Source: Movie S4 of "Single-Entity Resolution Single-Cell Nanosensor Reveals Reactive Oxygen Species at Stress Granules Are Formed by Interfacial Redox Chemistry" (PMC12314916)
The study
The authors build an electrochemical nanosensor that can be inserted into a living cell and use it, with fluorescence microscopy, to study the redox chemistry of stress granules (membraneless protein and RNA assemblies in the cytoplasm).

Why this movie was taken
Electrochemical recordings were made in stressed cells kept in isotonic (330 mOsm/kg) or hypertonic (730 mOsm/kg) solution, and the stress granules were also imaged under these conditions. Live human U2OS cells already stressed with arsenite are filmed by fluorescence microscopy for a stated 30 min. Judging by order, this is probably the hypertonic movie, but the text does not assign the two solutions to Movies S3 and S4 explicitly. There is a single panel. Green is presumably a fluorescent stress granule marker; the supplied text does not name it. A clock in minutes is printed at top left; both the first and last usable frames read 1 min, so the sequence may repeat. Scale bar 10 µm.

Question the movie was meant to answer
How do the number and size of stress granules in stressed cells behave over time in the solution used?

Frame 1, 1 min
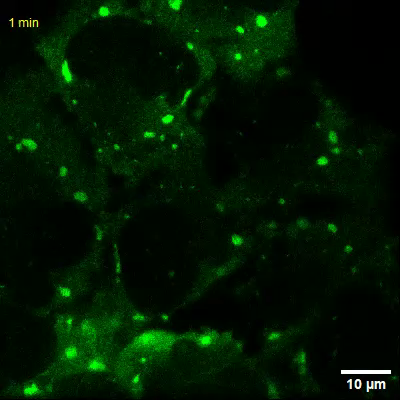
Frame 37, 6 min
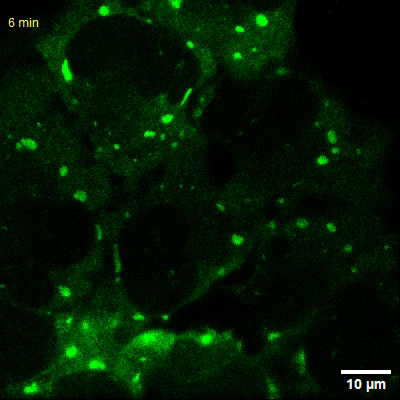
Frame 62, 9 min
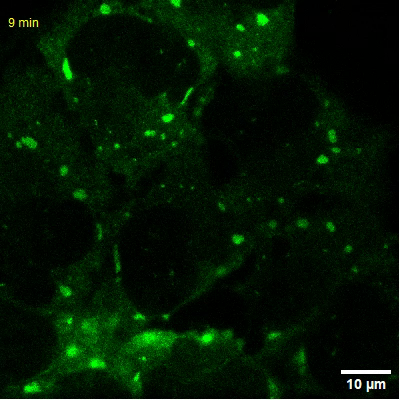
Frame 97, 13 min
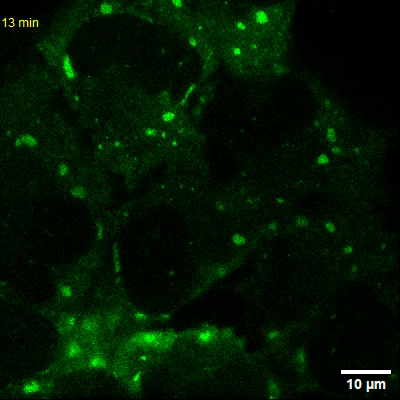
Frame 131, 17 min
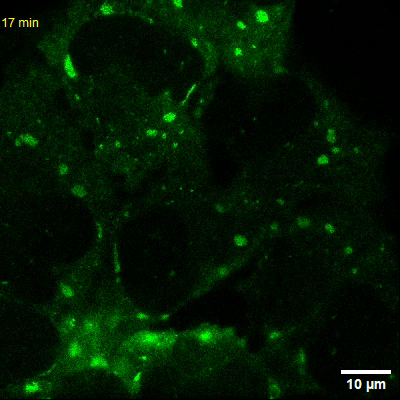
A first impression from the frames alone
Individual granules broaden and lose contrast without fusing. Seen: the isolated granule is compact and bright at 1 min and wider and paler by 20-30 min, with a fairly sharp outline and no partner absorbed. The notes measured about a fifth more radius here, and about 10-15% more median area with 15-20% less contrast across unsaturated granules. Shared dimming explains the lost brightness but not the wider outline. Known: coarsening by fusion or ripening should give fewer, larger granules, which is not seen. Inference: the granules may be taking up water, loosening their RNA-protein network, or flattening as the cell thins. A slow change of plane remains possible. The background asks about size, so a change in packing at constant number would matter for the redox reading.

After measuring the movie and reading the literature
Most measured stress granules widen and become paler
In one half-hour movie, 20 of 23 well-fitted stress granules became slightly wider and most became paler relative to their surroundings, although the paper says granule size did not significantly change; the cause is untested.

What is missing comes first. Whether granule volume or total marker changed cannot be tested here: there are no z-stacks, a rod-based focus control failed, and counts depend on brightness. The paper does not say which movie had which solution.

Stress granules are RNA-protein assemblies, marked here by G3BP1-GFP in arsenite-stressed U2OS cells. The paper reports no significant change in their size or number over 30 min; I found no measurement behind that. In this movie 20 of 23 well-fitted granules widened, by a median 9% in radius and 16% in area, while contrast to cytosol fell by about a fifth. The isolated granule grew from 4.6 to about 6.0 pixels in radius with no softer edge and no visible partner. The effect is uneven: six of twelve traced granules gained 14-32%, the others 1-8%. The 23 are a strict selection from 163 candidates in one field.

Simulated dimming did not widen granules, and blur narrowed the fit in all eight tested. In the companion movie only 4 of 9 little-saturated granules widened, though their contrast also fell. Widening, not lost contrast, is what distinguishes the main movie, and with one field each this cannot be credited to the solution.

Several measurements speak against a simple swelling story. Edges softened in three of eight granules. Brightness fell in steps at minutes 9, 18 and 20, and part of the isolated granule's widening follows these steps. Nuclear areas changed in opposite directions. Raw integrated signal fell, and the contrast-radius slope is shallower than isotropic dilution predicts. Normalised content is conserved within 12% in 8 of 12 granules assuming growth in three dimensions and 7 of 12 assuming two, so swelling and flat spreading are not distinguished.

Loosening of some granules, with the marker diluted in more volume, is the leading inference at about 0.4. A plane or acquisition change and flattening remain serious rivals. Water entry is untested.

The nearest known work found granules no more crowded than cytoplasm under arsenite and sparser under hyperosmotic stress. ASK3 condensates also change size with osmolality. What is left as new is modest: single pre-formed granules widening and paling in one movie whose paper treats size as constant. Matched z-stacks with a volume marker in both solutions would decide it.

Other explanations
1) Flattening or spreading with the cell (about 0.2). For: gaps between cells close by eye, the R-squared product fits about as well as R cubed, and granule (171,63) ends elongated. Against: flattening at constant volume should lower amplitude only if the granule becomes thinner than the optical section (inference); granule spacing unchanged.
2) Slow change of plane or an acquisition step (about 0.25). For: stepwise dimming at minutes 9, 18 and 20, part of the widening near these steps, softened edges in 3 of 8, inconsistent nuclear areas, about 4 px in-plane drift. Rod focus control failed. Against: median edge width unchanged; blur lowers R; moving toward a granule's equator should raise contrast (inference).
3) Bleaching, display, compression or filtering (about 0.1). For: cytosol dims by about a quarter; 23 of 163 candidates kept. Against: simulated dimming does not widen; companion dims without widening. Bleaching of a slowly exchanging fraction may explain lost contrast, but not width.
4) Partial dissolution (about 0.05). For: contrast and raw integrated signal fall. Against: outlines grow.
5) Fusion or ripening: not seen at the isolated granule; not tested for the rest.

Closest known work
Nearest: PMC11525929 (opened), Raman imaging of G3BP1-marked granules in live HEK293A: interior about as crowded as cytoplasm under arsenite, sparser under hyperosmotic stress. Same: granule packing depends on conditions. Differs: no individual granule followed while widening, no arsenite followed by an osmotic change. Left as new: single pre-formed granules widening while losing G3BP1 contrast, in one movie.
PMC7921423 (opened): ASK3 condensates are smaller at higher osmolality and grow briefly when the stress is relieved; not colocalised with stress granule markers.
PMC7948973 (opened): review; passages read do not report it.
PMC12262303, PMC11011872: abstracts only. Eight searches of open titles and abstracts found no direct report; this is not proof of absence.

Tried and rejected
Frame 1 as start (compressed). All-granule, all-frame fitting (no output). Loose filters that let in two scale-bar objects. Nuclear area as swelling index (inconsistent). Rod width as focus control (unstable fits). Threshold counts (fall with dimming). Formation movie as control (saturated, six granules). Claims withdrawn from the first version: five strong granules (six), a general 9 min delay, near-conserved G3BP1 as a shown result.

